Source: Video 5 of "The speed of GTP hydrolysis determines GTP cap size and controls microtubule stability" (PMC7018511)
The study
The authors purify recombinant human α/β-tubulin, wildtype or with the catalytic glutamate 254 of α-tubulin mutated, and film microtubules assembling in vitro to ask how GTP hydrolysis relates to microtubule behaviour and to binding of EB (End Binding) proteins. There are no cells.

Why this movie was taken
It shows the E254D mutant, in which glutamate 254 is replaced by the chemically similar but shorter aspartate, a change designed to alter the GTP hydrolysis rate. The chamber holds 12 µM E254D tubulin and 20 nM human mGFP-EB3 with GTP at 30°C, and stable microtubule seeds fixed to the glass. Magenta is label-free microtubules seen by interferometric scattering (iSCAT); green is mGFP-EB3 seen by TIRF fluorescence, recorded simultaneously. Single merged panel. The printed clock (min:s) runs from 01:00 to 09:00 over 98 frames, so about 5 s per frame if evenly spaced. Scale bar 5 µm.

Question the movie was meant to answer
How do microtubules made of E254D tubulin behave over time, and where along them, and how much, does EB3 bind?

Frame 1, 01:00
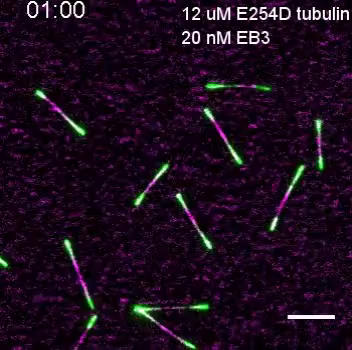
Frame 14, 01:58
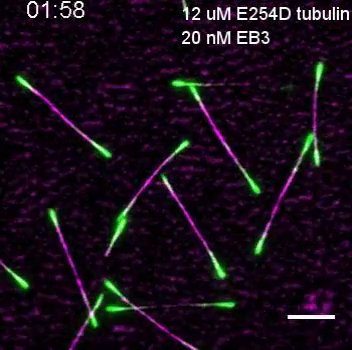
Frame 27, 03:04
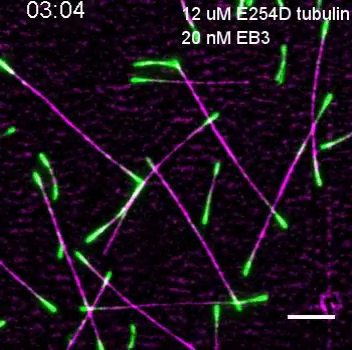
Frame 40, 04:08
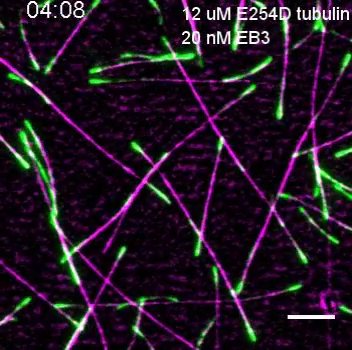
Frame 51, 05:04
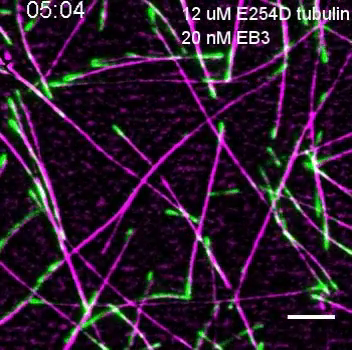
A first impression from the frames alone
A second, slower EB3 patch trails the tip comet along lattice that should already have matured. Frames: besides the tip comets, a small EB3 spot sits mid-lattice on the long oblique microtubule from about 01:18. It creeps the same way for minutes, roughly 1-2 µm/min by eye (clear at 03:24-04:48). A similar patch on the neighbouring microtubule follows several µm behind its faster tip (about 02:44-03:38) at roughly 2.5-3 µm/min. Scattering looks stronger behind the patch than ahead of it in several frames. The notes mention moving patches only late, in crowding, and assign them to companion microtubules. These start when the field is nearly empty. Established: split EB comets have been described when some protofilaments lag and a rear comet fills the lattice in. Inference: the patch could be a lagging protofilament group closing an incomplete E254D lattice. It could also be the tip of a second microtubule from a paired seed, which the scattering step would also fit.

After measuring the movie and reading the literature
Trailing EB3 patch: probably a second microtubule's end
On two mutant microtubules a dim EB3 patch creeps behind the faster tip; on one of them it travels with a step in scattering close to that of a second microtubule lying alongside, while on the other the scattering evidence is split.

What could not be shown comes first. No measurement resolved two filaments side by side, A's left arm has no clear mirrored step, and on C the same-pixel scattering test came out weak.

The observation itself holds in 2 of 2 microtubules. On the long oblique one (A) a dim EB3 patch runs from frame 8 to about frame 60 at 1.54 µm/min behind a tip at 4.13. On its neighbour (C) a patch runs at 2.92 behind 4.14 and is visible from the opening frames.

The reader offered two causes: lagging protofilaments closing an open lattice, or a companion microtubule. The movie holds its own calibration, a separate microtubule that joins microtubule E. Scattering behind over ahead is 1.74 for A, 1.72 for C and 1.85 for that known companion; shams give 0.93-1.21. At the same pixels before and after passage, A rises 1.56-fold and the known companion 1.64-fold, but C only 1.25-fold.

For A, lattice behind the patch (736-766) exceeds all 53 single-lattice windows (maximum 660), and a drop in scattering sat at the starting point in frames 1-7, before the patch lit up. A closing tube should only reach the single level. Against this, frames 44-48 give 668, the excess is about 1.45 times the mean single and not twofold (about 1.55 for the known companion), mottling along A is as large as the step, and the early drop is partly masked by the tip comet. I still favour a companion for A, at about 0.8.

For C the evidence is split. The spatial ratio and level behind favour a companion, but the level after passage (621) is a single-microtubule level, a later window beside the crossing gives almost no step (742 against 666), and the speed exceeds the three slow ends measured (1.5-2.6). I put a companion at about 0.6.

Seed pairing and minus-end identity are untested. A's speed merely matches one slow end, E's.

In Video 7 (E254D) 2 of 8 microtubules look similar by eye; 0 of 4 in wildtype Video 4 do. Numbers are too small, and bundling too uncontrolled, to call it a mutant effect.

The source paper plots slower inner tracks in Fig 3f without comment and describes split comets. The nearest opened paper, PMC6035287, describes rear comets from lagging protofilaments, but those move faster than the lead and catch up. Both patches here move slower.

Conclusion: a real feature, most likely ordinary bundling for A and undecided but leaning that way for C. Raw iSCAT or dim tubulin labelling would settle it.

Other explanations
(a) Lagging protofilaments closing an open E254D lattice: about 0.1 for A, 0.25 for C. FOR: a ratio of 1.74 alone fits 7-8 of 13 protofilaments ahead; A's 'ahead' level (439-472) is below the single mean (528); C's after-passage level (621) is a single-microtubule level; the paper reports E254D split comets. AGAINST: lattice behind exceeds single level in both spatial measures; A's early step preceded its patch; published rear comets run faster than the lead and catch up, while both patches here are slower. Distal single segments are dim anyway (T 410, E 320-380), so a dim 'ahead' is not diagnostic.
(b) Solution-nucleated microtubule landing alongside: a sub-case of companion. A short segment appears abruptly on C at frame 28. A's early step argues against this for A.
(c) Noise, drift or a stationary spot: about 0.02; excluded by straight tracks and shams.
(d) Height or orientation change: may inflate spatial ratios; does not explain A's same-pixel rise in 9/9 positions. For C it remains possible.

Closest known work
PMC6035287 (Aher 2018, opened, passages): leading and rear EB3 comets on one microtubule with reduced tubulin signal between them, from lagging protofilaments. Same two-comet picture; differs in that their rear comet is faster, catches up, and gaps reach 3-4 µm, with CLASP. It cites Doodhi 2016 (eribulin), not returned by my search and not opened.
PMC7018511 (source, opened): E254D split comets (Fig 3g) and uncommented inner tracks (Fig 3f); no scattering step measured.
PMC7280784, PMC8713758: search results only, not opened.
Left as new: only the scattering measurement on these two microtubules; no new biology is shown.

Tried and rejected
Uncentred scattering sums gave negative values on C and E and were replaced by ridge-centred sums. Lateral width could not tell one filament from two. A mirrored step on A's left arm was sought and not clearly found. C's abruptly appearing segment (frame 28, ratio 1.32) was not counted as a lagging comet. A later window for C gave behind 742, ahead 666 (ratio about 1.1); it overlaps the crossing with D, so it was set aside, but it is against the step.

